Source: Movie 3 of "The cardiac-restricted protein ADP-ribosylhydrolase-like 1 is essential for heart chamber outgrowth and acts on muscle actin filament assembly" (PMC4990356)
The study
The authors use Xenopus laevis embryos to ask what Adprhl1, a heart-expressed member of the ADP-ribosylhydrolase family, does during heart development. They reduce it with morpholinos and over-express it with transgenes.

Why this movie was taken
It is the control companion to a movie of a morpholino-injected tadpole. This sibling received only RNA for R-GECO1, a red fluorescent cytosolic calcium indicator (brighter when calcium rises), and no morpholino. Single panel showing the heart ventricle. The companion movie is a ventral view at stage 42 with anterior to the left; the same stage and view are presumed here. Greyscale camera images were false-coloured with the ImageJ GEM table; in the frames low signal looks dark blue to purple and high signal orange. Captured at 20 frames per second for 10 s; the companion is played at 5 frames per second, so movie frames may repeat. No scale bar or clock.

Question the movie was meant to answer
How does the calcium signal behave in the ventricle over time and space, and how does it relate to heart movement?

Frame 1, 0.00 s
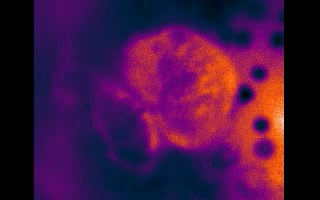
The tadpole's ventricle is a single pumping chamber, with a muscular wall and inner ridges, the trabeculae, around a blood-filled lumen. In each beat, an action potential spreading from the atria through the atrioventricular canal passes between cardiomyocytes via gap junctions. Calcium enters each cell, with some release from the sarcoplasmic reticulum, and binds troponin so the myofibrils shorten; its removal allows relaxation and refilling. R-GECO1 in the cytosol reports that rise and fall. This control, with Adprhl1 intact, should show how far the wave normally spreads and whether contraction follows, the baseline for asking whether the knockdown heart fails in calcium signalling or in the contractile machinery.

Here the ventricle is probably near the end of a contraction, with calcium still raised: the chamber is compact, its wall thick, the trabeculae crowd a narrow lumen, and the indicator is strong through much of the wall. It is strongest in the posterior wall and its trabeculae, but one frame cannot separate calcium from indicator amount or tissue thickness. The dim, thin-walled pouch beside the ventricle is probably outflow tract, which lies in front of the atria in dissected control hearts of this stage (PMC7390403), although an atrium is possible. The bright belly tissue behind, dotted with probable melanophores, is not cardiac muscle.

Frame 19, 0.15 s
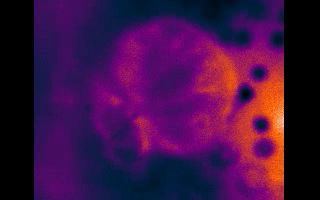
The ventricle is relaxing and refilling: its cardiomyocytes are clearing calcium from the cytosol, probably mostly through SERCA and the sodium-calcium exchanger, so troponin lets go and the wall gives way to incoming blood. R-GECO1 falls steadily while the chamber swells forward and sideways, its lumen widens and the trabeculae draw apart.

The anterior and lateral walls dim most, while the posterior wall holds its signal longest. Later calcium clearance there is possible, but thicker muscle, more indicator or glow from the neighbouring belly could also explain it. Stretching thins the wall and must add to the dimming, though the unchanged belly rules out a general loss of light. The adjoining pouch shrinks as the ventricle fills, as an outflow tract draining after ejection would, or an atrium emptying into the ventricle.

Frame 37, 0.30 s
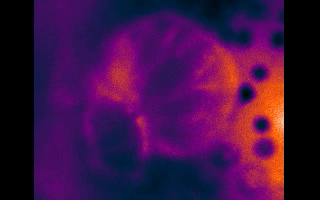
The ventricle is completing its filling, and a new calcium rise is probably starting at its anterior side. Most of its wall keeps dimming while the chamber widens a little further and the trabeculae stand apart, as expected of cardiomyocytes near resting calcium. R-GECO1 climbs only in the anterior region above the pouch, slowly at first and then clearly from about 0.23 s, spreading into one broad patch while neighbouring wall stays dim.

The tissue there is not visibly shortening, so calcium is probably leading force. The patch could be early-activated ventricle, or atrium or atrioventricular canal firing beneath it; tissue moving or stacking up could contribute.

The pouch refills and its wall thins. It lies where an outflow tract would, but the ventricle has not begun to shrink, so ejection does not readily explain this, and its identity stays open. The posterior wall's persistent signal now makes slow calcium clearance there less likely than thickness, indicator amount or belly glow.

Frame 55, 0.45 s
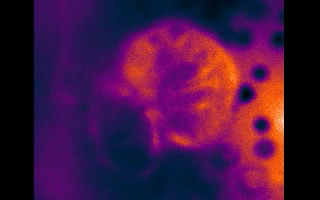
The ventricle is now firing as a whole and entering systole. R-GECO1 rises through most of the wall within about 0.1 s: the lateral and posterior walls climb together, half risen by about 0.36-0.38 s, and the trabeculae follow at about 0.40 s. The anterior wall was about 0.07 s ahead of them. This supports excitation running quickly from cell to cell after an early anterior start, although 20 frames per second cannot resolve its path.

The cardiomyocytes begin shortening by 0.35 s, while calcium is still climbing. The anterior wall pulls back furthest, the sides move in, and the trabeculae crowd into a narrowing lumen, presumably pushing blood out. Shortening thickens the muscle and adds to its brightness, but the posterior edge barely moves and still brightens, so calcium itself is rising.

The early patch mostly travels inward with the wall, favouring ventricular muscle; its fading forward edge may be atrium or atrioventricular canal. The pouch enlarges during this shortening and is drawn backward, as an outflow tract receiving blood would be, but a filling atrium remains possible.

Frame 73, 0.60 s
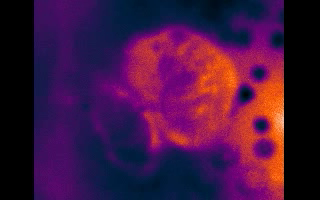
The ventricle reaches its smallest size by about 0.55 s and holds it to 0.60 s, while its calcium transient has already begun to turn over, starting where it began. The anterior wall dims steadily from about 0.45 s, its bright patch flattening into the surrounding muscle, while the posterior wall and trabeculae stay near peak until about 0.55 s and only slip slightly by 0.60 s. Over the same interval one lateral wall continues inward and the anterior edge edges backward. Thickening muscle should look brighter, so anterior dimming most likely means calcium is being cleared. Shortening continues for about 0.1 s past that local calcium peak, as expected if force lags calcium because troponin and crossbridges take time to release.

The pouch now joins in: its rim, especially next to the ventricle, brightens and its far side starts to draw inward. Activation after the ventricle favours outflow tract myocardium, last in the conduction sequence, over an atrium, although wall thickening or movement into focus could add signal.

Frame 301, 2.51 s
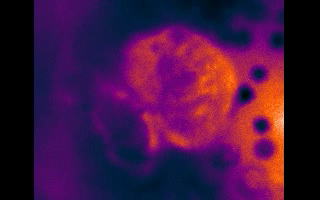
The ventricle repeats the same beat with little change: each calcium transient drives one contraction and then clears before the next. The frames at 0.60, 1.88 and 2.51 s catch nearly the same late-systolic state, giving a period of 0.62-0.63 s (about 96 beats per minute). R-GECO1 brightness and chamber size show no obvious alternation or drift, suggesting that calcium uptake and release balance over each beat.

The anterior wall again fires first, at 2.12-2.19 s, when the chamber is widest; muscle thickening therefore cannot explain it. The remaining wall follows by 2.28-2.35 s as shortening takes hold. This recurring start suggests a consistent activation route, probably from the atrioventricular canal, though its entry point is not visible.

The pouch shrinks at 1.96-2.04 s as the ventricle relaxes and enlarges mostly while the ventricle shortens. That suits an outflow tract filled by ejection and squeezing afterwards, but in a repeating rhythm activation after one ventricular beat also precedes the next, so an atrium is not excluded.

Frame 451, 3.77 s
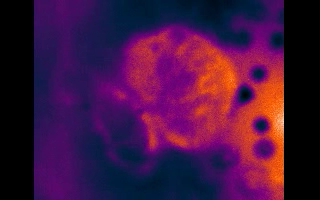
The control ventricle keeps its steady cycle of calcium release, contraction and clearance. The heart at 3.77 s nearly matches those at 2.51 and 3.14 s in R-GECO1 pattern and chamber size, so I see no sign of weakening, dropped beats or alternation over these two further cycles.

Relaxation shows the coupling from the other side. The anterior wall loses half of its R-GECO1 rise by about 3.16 s, but is half-way forward only at about 3.27 s and moves fastest from 3.25 to 3.30 s. Over the whole chamber the lead is smaller, roughly 0.04 s. Calcium clearance therefore seems to precede most anterior relengthening, where thinning by stretch can explain only the later dimming; elsewhere the two largely overlap.

The pouch rim bordering the ventricle keeps its own timing: it stays bright through 3.45 s while most ventricular muscle is dim, fades by 3.53 s as the ventricle fires, then recovers by 3.69-3.77 s. That suggests separately timed myocardium, perhaps with a longer transient, although the rim turning edge-on could contribute. Atrium and outflow tract both remain possible.

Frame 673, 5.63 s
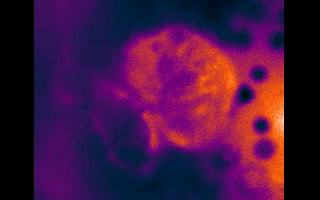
The control ventricle has run about three more cycles without visible change: the frames at 3.77, 5.00 and 5.63 s catch nearly the same late-systolic heart, so the period holds near 0.62 s. R-GECO1 pattern, chamber size and trabecular arrangement all return, suggesting that cardiomyocytes remove as much calcium as they admit and release in each beat.

The order also repeats. The anterior wall is about half dimmed by 5.03 s while still fully drawn in, and advances mainly from 5.06 to 5.21 s. R-GECO1 itself fades with a half-time of about 0.12 s after calcium is removed in vitro (PMC3586699), so true clearance probably leads relaxation by even more. The anterior wall brightens from 5.23-5.31 s, and the rest follows by 5.39-5.47 s as shortening proceeds.

The pouch shrinks at 5.00-5.16 s with its ventricular rim bright, and is large at 5.47 s with that rim dim, so its own muscle probably contracts. It begins enlarging before the ventricle ejects, leaving passive stretch of an outflow tract or atrial filling possible.

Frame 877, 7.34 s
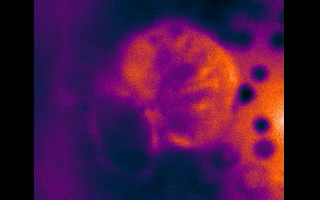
The control ventricle keeps the same rhythm for nearly three more cycles. The heart at 7.34 s matches 6.71 s in R-GECO1 pattern, lumen and trabeculae, so the 0.62-0.63 s period and the balance of calcium entry and removal both hold.

Each transient is lopsided. Most of the ventricular wall brightens within about 0.1-0.15 s, after the anterior wall leads at 7.18-7.26 s, but takes roughly 0.2 s to dim, from 6.87 to 7.10 s. That fits channels admitting and releasing calcium quickly while pumps and exchangers clear it more slowly, though the indicator's own unbinding stretches the decline. Dimming starts while the muscle is still fully shortened, at about 6.87-6.92 s. By 7.02 s the anterior wall is as dim as it will get but has covered less than half of its way forward; the chamber as a whole is already well over half re-expanded, and is nearly full by 7.10 s.

The pouch's ventricular rim brightens by 6.78 s, just after ventricular firing, and the pouch is smallest at about 7.02-7.10 s. An atrium would need about 0.45 s of conduction delay, which favours outflow tract, but its enlargement before ejection remains unexplained.

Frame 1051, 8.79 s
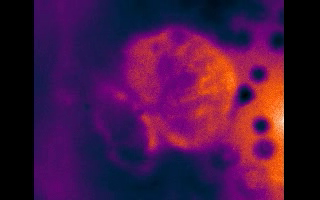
The control ventricle has completed just over two more beats unchanged: each calcium rise recruits one contraction, and clearance begins before refilling. The hearts at 8.17 and 8.79 s nearly match in R-GECO1 pattern, lumen and trabeculae, so the 0.62-0.63 s period holds. The anterior wall again brightens first, at 8.40-8.48 s in a fully expanded chamber.

Refilling may need more than calcium removal. The anterior muscle reaches its dimmest by about 8.27 s, yet more than half of its forward travel is still to come, mostly by 8.32 s and ending by 8.38 s, just before the next anterior rise. Delayed crossbridge release could explain that late advance, but so could a push of blood from an atrium outside the view.

That timing favours outflow tract for the pouch: its rim and a spot on its far side brighten as it shrinks, from 8.72 to 8.79 s, after the ventricle's main shortening. Its re-expansion with the filling ventricle could be recoil, traction or blood passing through, so the identity remains probable, not proven.

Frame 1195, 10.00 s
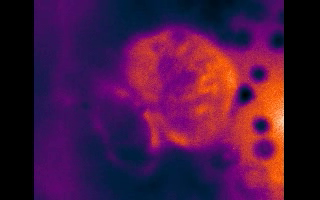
The control ventricle completes nearly two more beats, still coupling one calcium transient to one contraction. The hearts at 9.37 and 10.00 s nearly match, so the period remains 0.62-0.63 s, roughly 16 beats over the movie without visible fatigue or alternation.

Most of the muscle dims through 9.53 s, when the chamber is already more than half reopened, and it is fully open by about 9.63 s. The anterior wall gains R-GECO1 signal by 9.68 s and clearly by 9.77 s. Most of the ventricle then brightens and shortens together by 9.84 s. Calcium therefore leads visibly in the anterior wall; over the whole ventricle its half-rise precedes half-shortening by about 0.04 s per beat, less than one camera interval.

Intact Adprhl1 thus accompanies organised excitation, working contraction and timely relaxation. Against this baseline, similar transients with weak shortening after knockdown would point to the contractile machinery; lost or disordered transients would point upstream. R-GECO1 is uncalibrated and muscle thickness changes, so absolute calcium levels remain unknown. The pouch repeats its delayed cycle, leaving outflow tract probable but unproven.

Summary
The control ventricle works as an electrically coupled muscle pump. Excitation raises cytosolic calcium, calcium lets the myofibrils shorten, and clearance permits relaxation and refilling. At 0.00 s the chamber is contracted and late in its transient. By 0.15-0.30 s its wall dims in R-GECO1, the lumen widens and the trabeculae separate. The anterior wall then brightens first, clearly from about 0.23 s. The lateral and posterior walls and trabeculae follow by 0.35-0.45 s, as the wall moves in and trabeculae crowd the lumen. Anterior calcium turns over from about 0.45 s while shortening continues to about 0.55 s. Dimming begins while the chamber is still small and overlaps its reopening. This cycle repeats about 16 times, every 0.62-0.63 s (about 96 beats per minute). The transients are evenly spaced and of similar strength, each paired with one inward wall movement, without visible dropped beats, alternation or fatigue. The adjoining pouch follows its own delayed cycle and is probably outflow tract.

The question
The movie answers clearly for rhythm and coupling, but only partly for spatial spread. R-GECO1 rises and falls once per contraction throughout. The anterior wall leads (0.23-0.30, 2.12-2.19, 7.18-7.26 and 9.68-9.77 s), and the rest of the ventricle follows within about 0.1 s. Calcium visibly precedes anterior shortening; over the whole ventricle its half-rise leads half-shortening by only about 0.04 s. In relaxation the anterior wall is half dimmed about 0.1 s before it is half relengthened (3.16 against 3.27 s), while the whole chamber shows a lead of only about 0.04 s. The exact path, entry point and calcium concentration remain unresolved, because sampling is coarse and thickening muscle adds brightness. The movie supplies a working baseline; it cannot by itself show what Adprhl1 does. In the companion movie the knockdown heart still cycles its calcium, about every 0.69 s, without beating, and a later paper describes propagation across the inert ventricle as unaffected (PMC7390403), which points downstream of excitation.

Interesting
First, the anterior wall fires first in every beat, about 0.07-0.1 s ahead of the rest. This could mark where excitation enters from the atrioventricular canal, or atrial tissue lying beneath. I am confident of the timing, moderately of its ventricular origin. Faster voltage imaging with optical sectioning and contraction blocked would map it.

Second, the pouch's ventricular rim brightens after the ventricle fires (6.78 s), the pouch enlarges mostly during ventricular shortening, and it shrinks as the ventricle relaxes (5.00-5.16 s). Late-conducting outflow myocardium could sustain forward flow, but an atrium remains possible. In the companion heart, which does not move, a separate region at the similarly placed end also fires about 0.2 s after the ventricle, so motion need not explain the delay. I lean moderately toward outflow tract; tracing blood cells and imaging chamber-specific reporters would test it.

Third, the anterior muscle is already at its dimmest with more than half of its forward travel still to come (7.02 and 8.27 s). Slow crossbridge release, or a late push of atrial blood, could set this delay. The sequence is clear there and its cause uncertain. Imaging all chambers together, then altering filling or slowing crossbridge cycling, would separate them.

